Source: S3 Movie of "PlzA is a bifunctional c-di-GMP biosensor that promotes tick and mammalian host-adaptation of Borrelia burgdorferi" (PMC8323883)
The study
The authors examine what the second messenger c-di-GMP and its only known effector protein in this bacterium, PlzA, do in the Lyme disease spirochete during its tick and mammalian phases. They use mutants in ticks, mice and culture.

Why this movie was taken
It is one of a set of movies comparing how different strains swim in liquid culture. This one shows ΔplzA spirochetes, which lack PlzA; companion movies show wild type, Δrrp1 (lacking the enzyme that makes c-di-GMP) and a strain that makes c-di-GMP constitutively. Live bacteria at mid-logarithmic growth in BSK-II medium, single panel, darkfield microscopy, ×100 objective (total magnification ×1000). There is no fluorescent marker: the spirochetes appear bright on a dark background because they scatter light. Methods state that each field was imaged for 10 s; the file has 298 frames. No clock or scale bar is printed.

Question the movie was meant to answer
How do spirochetes without PlzA move in liquid medium, in their swimming, bending and changes of direction?

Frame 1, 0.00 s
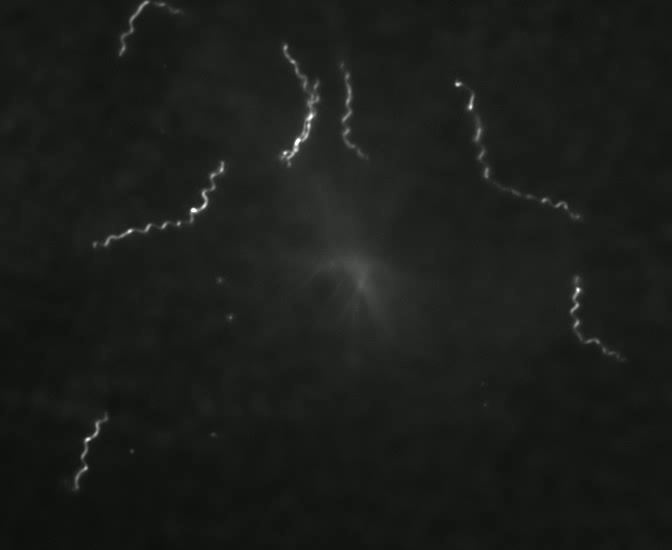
Each *Borrelia burgdorferi* cell is driven from within: bundles of periplasmic flagella, anchored near both poles, lie between the cell cylinder and the outer membrane. In earlier work, these stiff filaments give the body its flat-wave shape, and their rotation sends waves along it. The cell runs when the two polar bundles rotate in opposite senses, as seen from the motors; when they rotate in the same sense it flexes and makes no headway, and swapping both reverses the run. Chemotaxis signalling, notably phosphorylated CheY3, coordinates the poles. Rrp1 makes c-di-GMP and PlzA binds it; PilZ-domain proteins in some other bacteria act on flagellar motors, so the movie asks how cells without PlzA run, flex and reverse.

At the start, the ΔplzA cells keep regular waves along most of their length, so their flagella are evidently assembled and still shape the body. Several bend sharply near the middle, which could be a flex, a pause during reversal, or, in the longest cells, a division site joining two daughters. One bright doubled stretch is either two cells lying side by side or one folded back on itself. The hazy radiating patch is not a group of cells but most likely a fixed mark in the optics, since the companion Δrrp1 movie shows it at the same place. A single frame cannot show whether any cell is swimming.

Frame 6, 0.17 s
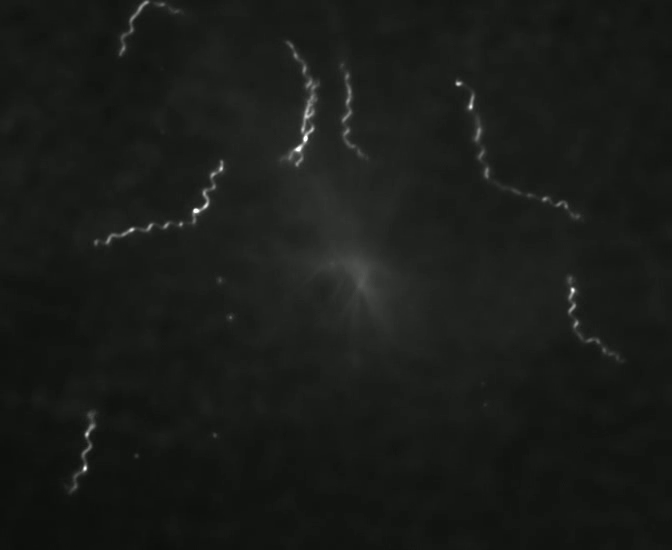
Flagellar activity is uneven among these ΔplzA cells, and none makes a clear run in this interval. In the tightly overlapped stretch the strands shift against each other and their lower ends open into a fork. Two free ends there favour two cells lying side by side over one folded cell; their motors are probably working waves against each other, though passive sliding could contribute.

The short isolated cell tilts a few degrees and its bright crests shift along it, which suggests body waves driven by rotating flagella, but it gains little ground along its axis. Drift may add to this, since nearby specks also move. The bent cell at the far side swings one arm while the other hardly moves, as in a weak flex. The remaining cells keep nearly the same wave crests and bends, so their motors are probably paused or stalled, perhaps with the body stuck to the glass. So brief an interval cannot tie this to PlzA loss.

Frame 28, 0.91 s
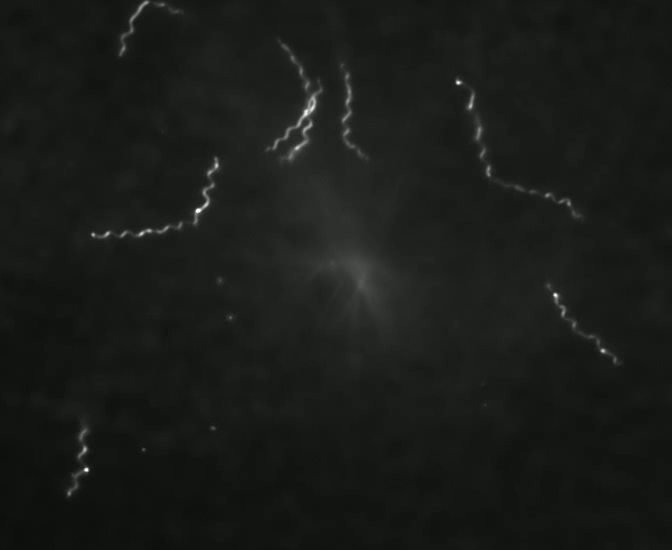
Flagellar output in these ΔplzA cells still goes into bending and swinging rather than running: no cell makes clear sustained headway. The cell at the far side gradually opens its bend until it is nearly straight, one arm sweeping round while the far end stays almost in place. Such a slow release could be a flex ending as the polar motors change state, or elastic recoil with one end held on the glass.

In the overlapped pair, the single long upper arm leans inward until it stands upright at about 0.44 s, then swings back out by 0.71 s as its crests rearrange. That quick sweep of one free end is probably driven by the bundle at that pole. The lower arms meanwhile close together, then part widely while the upper part stays crossed, strengthening the two-cell reading. Both arms of the long bent cell swing slightly about a bright, fixed angle, which could be a division site or an attachment point; waves along its longer arm become more even.

The short cell's upper end blurs and draws slightly toward its lower one, perhaps by tilting out of focus. Nearby specks move differently, so uniform drift is a weaker explanation than I suggested. Two cells hardly change, consistent with paused motors or adhesion.

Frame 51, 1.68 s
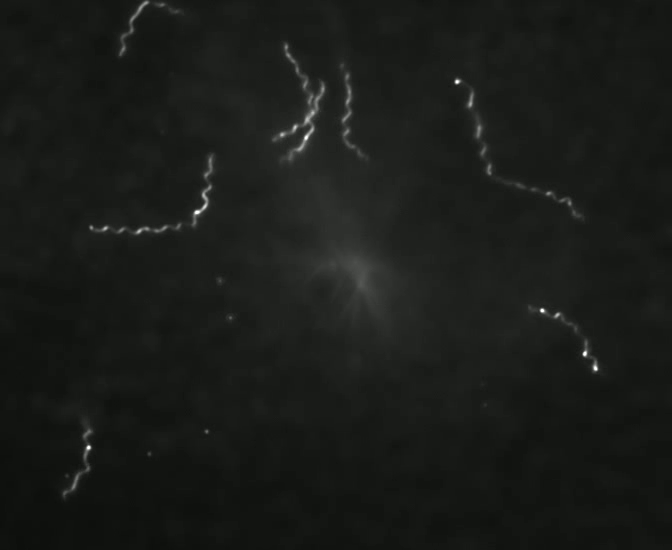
Flexing still dominates: these ΔplzA cells change shape without making sustained runs. The far-side cell, nearly straight until about 1.28 s, bows within roughly 0.13 s as both ends swing to the same side, then stays curved. Such an abrupt bend fits a motor-driven flex, perhaps with both polar bundles turning in the same sense, though rolling of an already curved body could contribute. Because both ends move, my earlier suggestion that one was held on the glass no longer fits well.

In the crossed pair, the long upper arm swings inward until about 1.41 s while one lower arm lifts outward; both then return at least partway, and the other lower arm reworks its crests. If the bodies run straight through the crossing, the two swinging arms belong to different cells, so both partners are probably driving movement at the same time, although one could also push the other at the contact. The long cell's bend briefly rounds and its bright crest shifts, making a rigid hinge less likely. The short cell keeps reshaping its waves almost in place; the steadier cells still look paused or stuck.

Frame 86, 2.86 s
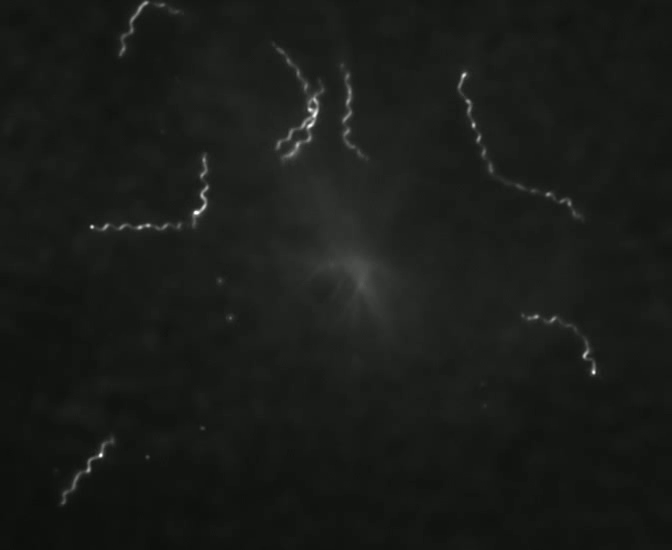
Flagellar force in these ΔplzA cells can act on one half of a cell at a time. A second long bent cell, until now among the steadier ones, works its upper end through a changing hook. Then, between 2.66 and 2.86 s, it unhooks that end and remakes the waves of the whole arm down to the bend, while its other arm barely changes. Probably that pole's motors changed speed or sense while the other half was stalled or held on the glass, so calling this cell paused or stuck was too simple.

The far-side cell did not simply stay curved, as I wrote: it partly straightens by 1.89 s, bows again by 2.09 s and then holds, consistent with repeated flexing or rolling. The right-angled long cell rearranges its crests for about 0.1 s near 2.4 s and then settles back into the same corner, so that flex is actively revisited rather than frozen. The short cell swings its upper end outward by about two fifths of its length while its waves even out. Its middle also slips by roughly a tenth of its length toward its lower end, so that end is not firmly held. The crossed pair closes and reopens its lower arms. No cell makes a fast run.

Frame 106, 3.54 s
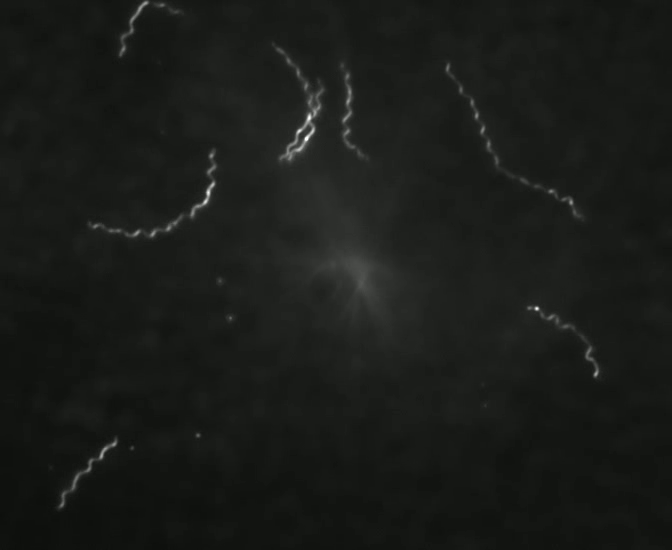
Stored bending can be released suddenly in a ΔplzA cell. The long cell with the right-angle bend holds that corner until 3.43 s, although crests on its longer arm shift slightly. By 3.54 s the bend has spread into a smooth arc, while the two ends move only a little. So abrupt a change suggests that a polar motor changed speed or sense, or that a contact with the glass gave way and the stiff body recoiled. The corner was therefore a held flex, not a permanent kink, although a dim spot remaining there leaves a division site possible.

The second long cell finishes losing its hook by 3.10 s and swings that arm outward, its other arm again nearly still. The far-side cell opens at 3.43 s, then curves a little again, and the short cell bows and straightens almost in place; both fit repeated flexing. The crossed pair's lower arms draw close, their waves running nearly parallel, perhaps through mechanical contact. Two cells remain still, and none runs.

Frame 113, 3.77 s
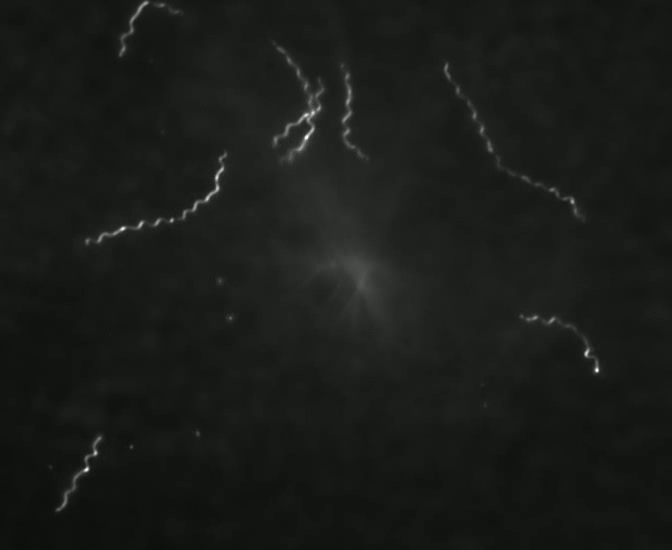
The long cell that lost its right-angle bend goes on straightening, so the release was more than one quick snap. Its longer arm swings out progressively until about 3.70 s and then slows, while wave crests rearrange along that arm and a corner briefly sharpens again before rounding off. Simple elastic recoil should mostly relax one held bend; continued reshaping of the waves makes working flagella more likely, with recoil possibly helping.

In the crossed pair, one lower arm lifts away from about 3.64 s while its partner stays almost in place, so any mechanical contact between them is loose, and one cell probably drives the parting. The short cell swings its upper end back through an arc while its lower end and nearby specks barely move, so its own flagella explain the swing better than drift. The far-side cell bows again, mainly by moving its upper arm. The second long cell is nearly quiet now, two others stay still, and none runs.

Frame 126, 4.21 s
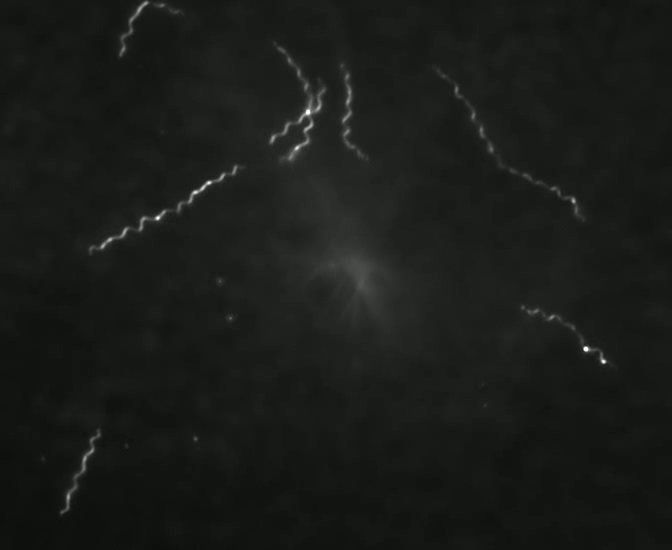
The two halves of the long, formerly right-angled ΔplzA cell straighten one after the other, so each probably answers to its own polar flagellar bundle. Its upper arm swings outward by 3.91 s while the other half keeps its crests. That leaves a sharp mid-body step until 4.07 s, then by 4.14 s the second half rearranges too and an even wave runs end to end. In other *Borrelia* work, running cells are this straight, with opposed bundle rotation; here both ends shift only slightly, so this may be a pause or the start of a run. The step could mark a division site, but it smooths away, so it is not a rigid hinge.

The far-side cell opens its bow gradually. In the crossed pair, one lower arm lifts, drops beside its almost still partner by 4.07 s, then begins lifting again. The second long cell, recently quiet, swings its upper end in the last 0.07 s, suggesting that pole's motors have resumed. The same two cells stay still, and none runs.

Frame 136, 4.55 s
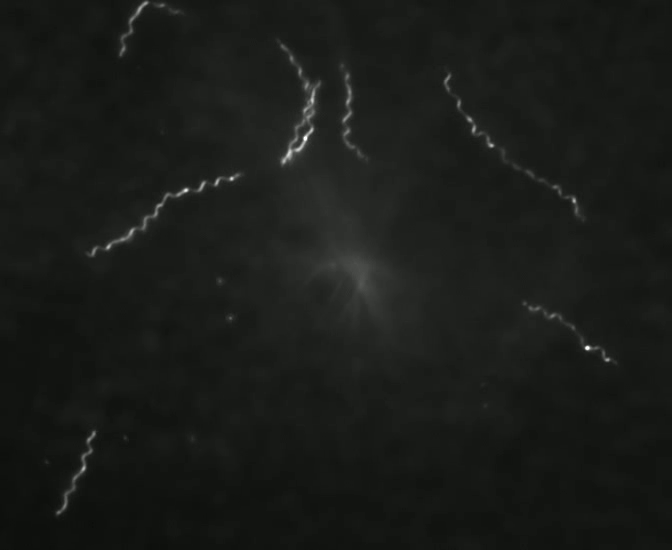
Straightening did not lead to a run in the long, formerly right-angled ΔplzA cell: it stays nearly straight until about 4.31 s, then flexes again. By 4.38 s a shallow mid-body bend appears, and it deepens to 4.55 s as the half nearer the crossed pair swings down and its crests rearrange, while the opposite end hardly moves. The straight shape was therefore probably a brief pause between flexes, ended when one polar bundle changed speed or sense. The bend's return near mid-cell could reflect a softer division site, or simply where waves from the two bundles meet.

In the crossed pair, the lifted lower arm swings back from about 4.31 s until the tips meet near 4.44 s and the bodies lie interlaced. The second long cell keeps reshaping its upper arm, swinging that end inward after 4.44 s while its other arm stays quiet. Both ends of the short cell shift only slightly. The same two cells stay still, and none runs.

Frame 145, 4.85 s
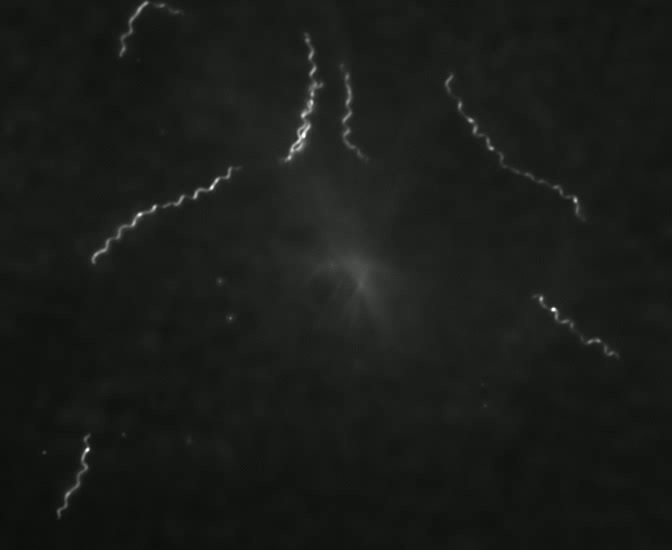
The flex in the long, formerly right-angled ΔplzA cell is rebuilt rather than held at one place. Until about 4.71 s its end nearer the crossed pair swings farther down, and the bend shifts toward that end. Between 4.71 and 4.78 s the crests rearrange and that arm swings back up, leaving a gentler bend in the opposite half. A bend that relocates this way argues against my softer mid-cell division site. It fits better a changing balance between waves from the two polar bundles, probably as one motor set changed speed or sense. The ends shift only slightly, so this work yields no run.

The far-side cell loses its bow between 4.65 and 4.71 s and stays nearly straight. One upper arm of the crossed pair swings in line with its partner while the lower tips stay together, bringing the bodies into closer overlap. The second long cell straightens its hooked arm by 4.78 s, then hooks it again. The short cell flexes weakly at its upper end, and the two still cells remain quiet.

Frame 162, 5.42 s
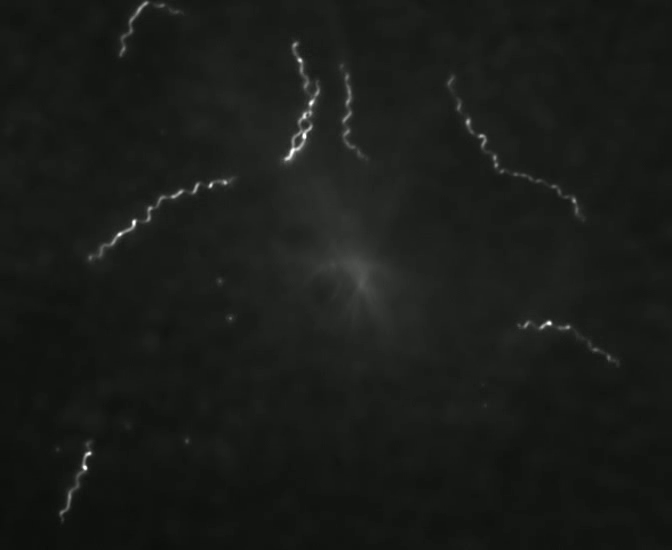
One ΔplzA cell now turns its whole body without travelling. The far-side cell, still nearly straight, pivots by roughly 25 degrees from about 4.95 to 5.32 s: its inner end swings down, its outer end rises slightly, and its middle stays almost in place. By 5.42 s it has bowed sharply. Probably unbalanced thrust from the two polar bundles turned it, then a motor change flexed it. Because both ends move freely, firm adhesion is unlikely; flexing here changes its heading but yields no run.

The long, formerly right-angled cell holds its gentle bend until 5.32 s, then within 0.1 s swings the end nearer the crossed pair down into a smooth arc. The second long cell's upper arm returns to similar crest patterns, as expected of waves driven repeatedly by one bundle, while its other arm stays quiet. In the crossed pair, one upper arm swings out, back and out again. The short cell sways by only a few degrees, and from about 5.25 s its upper end draws in and blurs, probably by curling or tilting out of focus. The two still cells do not change.

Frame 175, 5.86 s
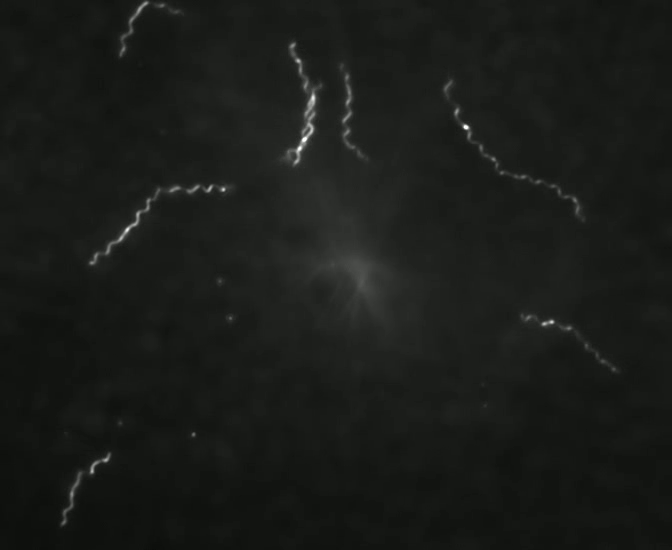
Flexing in the ΔplzA cells again concentrates curvature at one place. The long, formerly right-angled cell starts as a smooth arc. By 5.66 s it has gathered that arc into an obtuse corner between two straighter, evenly waved arms, then mostly holds it. Opposing waves from the two polar bundles probably meet there. A corner returning near mid-cell means I dismissed a softer division site too readily.

The short cell makes its strongest flex so far. It is nearly straight until 5.66 s, then its upper part swings outward to form a sharp bend by 5.86 s while its lower end shifts only slightly. One polar motor set probably changed speed or sense; nearby specks drift a little, but drift would not bend the body.

The far-side cell stays bowed and turns back by under 10 degrees, undoing part of its earlier pivot. In the crossed pair, the lower tips fork narrowly and an upper arm swings inward, then back. The second long cell reworks only its upper arm, the two still cells do not change, and none runs.

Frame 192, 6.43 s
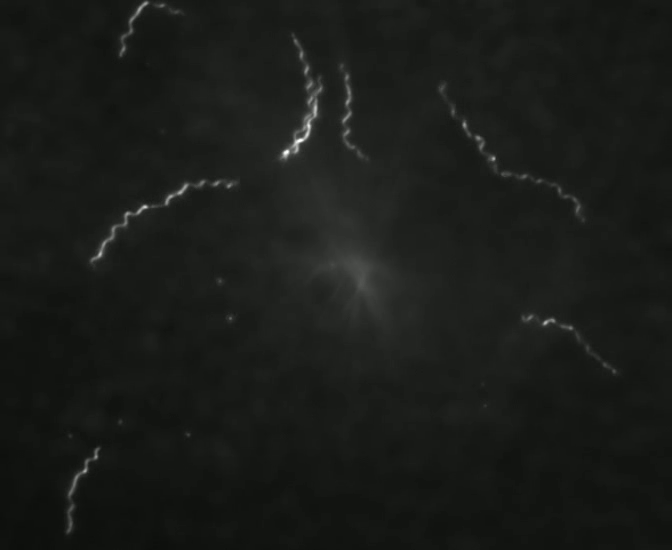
A flex in these ΔplzA cells can be held frozen and then released. The long, formerly right-angled cell keeps its obtuse corner until about 6.23 s, with the crests of both arms almost fixed. My picture of opposing waves meeting there therefore fits poorly during the hold; its motors were more likely paused or stalled. By 6.33 s the corner is rounding, and by 6.43 s a smooth arc with rearranged crests replaces it while the ends shift little. Crest changes in both halves suggest resumed motor activity, perhaps helped by elastic recoil.

The short cell instead opens its sharp bend gradually. The far-side cell deepens its bow by about 6.13 s, then largely undoes it. In the crossed pair, the lower tips close and the gaps between the interlaced bodies change as they curve together, consistent with waves sliding past each other. The second long cell straightens its upper arm against a quiet lower one, leaving a mid-body corner at 6.43 s. The two still cells do not change, and none runs.

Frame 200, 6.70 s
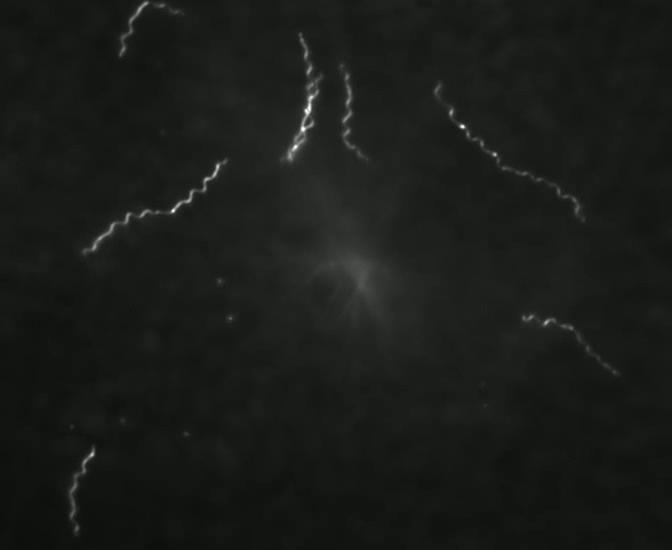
Bending reverses along one half of the long, formerly right-angled ΔplzA cell, turning its smooth arc into a shallow S. The end nearer the crossed pair swings up, fastest until about 6.53 s and then more slowly, while the opposite arm shifts only a little. Curving past straight the other way is more than elastic recoil should produce alone, so one polar bundle probably drove it, perhaps after its motors changed speed or sense. A short, dim, nearly waveless stretch stays at mid-body beside the new bend. It strengthens the division-site reading, though opposing waves cancelling there, or local tilt, could look similar.

The second long cell loses its mid-body corner by about 6.53 s and hooks its upper end again, its lower arm quiet. The crossed pair straightens together while the gaps between the bodies shift, as if their waves slide past each other. The short cell tilts and reshapes its curve slightly. The far-side cell pauses in its remaining bend, the two still cells do not change, and none runs.

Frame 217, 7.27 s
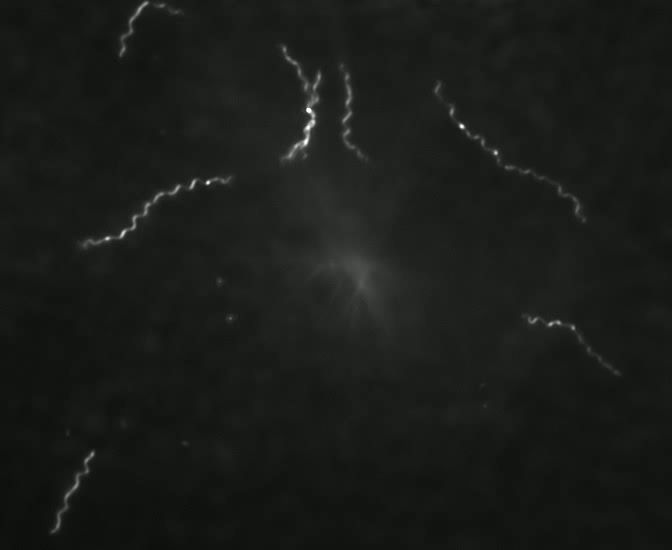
The long, formerly right-angled ΔplzA cell inverts its S-shape, apparently using both halves. Until about 7.07 s its two bends relax gradually and its crests rearrange. The end nearer the crossed pair then swings down, fastest after 7.17 s, while the opposite half takes the opposite curve by 7.27 s. Both halves curving past straight suggests that both polar bundles changed their output, although rolling of a bent body could also invert an S. The dim mid-body stretch fills with ordinary waves, so I gave it too much weight as a division site. Both ends gain almost no ground.

The short cell straightens its bow, then in the last 0.1 s swings its lower end outward about a nearly fixed upper end, a jump too local for drift. In the crossed pair, the lower tips fork narrowly by 7.00 s, then one upper arm swings away, leaving that cell bowed around the contact. The far-side cell only sharpens its bend slightly. The second long cell is quiet, the two still cells do not change, and none runs.

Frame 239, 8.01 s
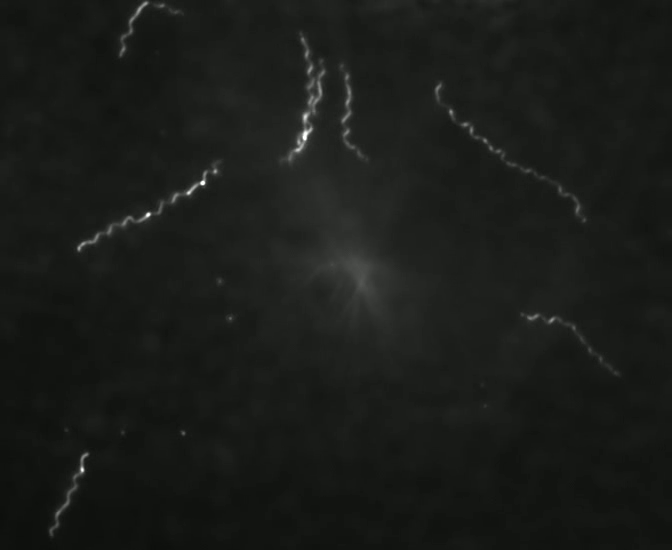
The shorter cell of the crossed ΔplzA pair now slides along its longer partner. Both of its tips shift upward, by roughly a tenth of its length, while the partner's lower tip stays in place; a change of shape alone would not carry both ends the same way. Waves running along the body probably find purchase on the neighbour, although the partner's own waves could also pass it along. The partner's outswung upper arm closes in after about 7.64 s, so the bodies come to lie side by side.

The long, formerly right-angled cell clears its S-shape in two steps, suggesting that its two halves again change separately. Until 7.64 s the half away from the crossed pair straightens, while the other bend shifts toward its own tip and tightens. Between 7.64 and 7.78 s that tip swings up and the whole cell becomes straight. A bend that moves along one arm and then vanishes fits a change in one polar bundle's output better than the rolling I considered, with recoil perhaps helping. The cell stays straight to 8.01 s without advancing; its tip merely draws in slightly, probably by curling or tilting.

The second long cell reworks only its upper arm, returning to earlier crest patterns. The short cell bends its upper end after 7.88 s. The far-side cell slightly rounds its bend, and the two still cells do not change.

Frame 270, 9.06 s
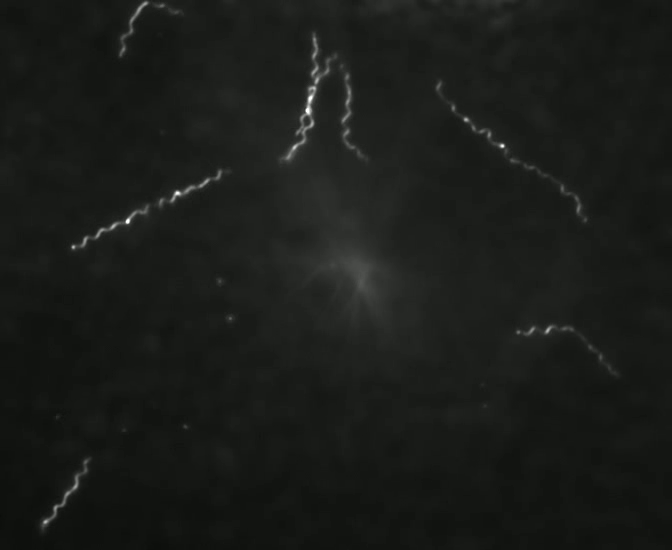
The shorter cell of the crossed ΔplzA pair slides a further tenth of its length along its partner by about 8.4 s, then stops. Its lower tip now separates beside the partner well short of the partner's own end, which has not moved, so it has changed place along its neighbour by about a quarter of its length since the slide began. Its upper arm swings out after 8.89 s, almost reaching a still neighbour, which does not move.

The long, formerly right-angled cell completes another flex cycle and again returns to straight without running. Its straight shape lasts to 8.18 s. By 8.35 s both halves have bent, leaving a mid-body step that spreads into a smoother S by 8.55 s and then relaxes, fastest after 8.89 s. Bending in both halves suggests that both polar bundles changed output. Both tips then extend slightly outward, as straightening would produce, rather than shifting together as in a run. A dim mid-body gap returns by 9.06 s, so I may have discounted a division site too soon, although local tilt or cancelling waves remain possible.

The short cell swings its lower end outward until 8.55 s, then back as it straightens. The far-side cell slowly lowers its inner arm about a held bend. The second long cell alternately curves and straightens only its upper arm. No cell makes a fast run.

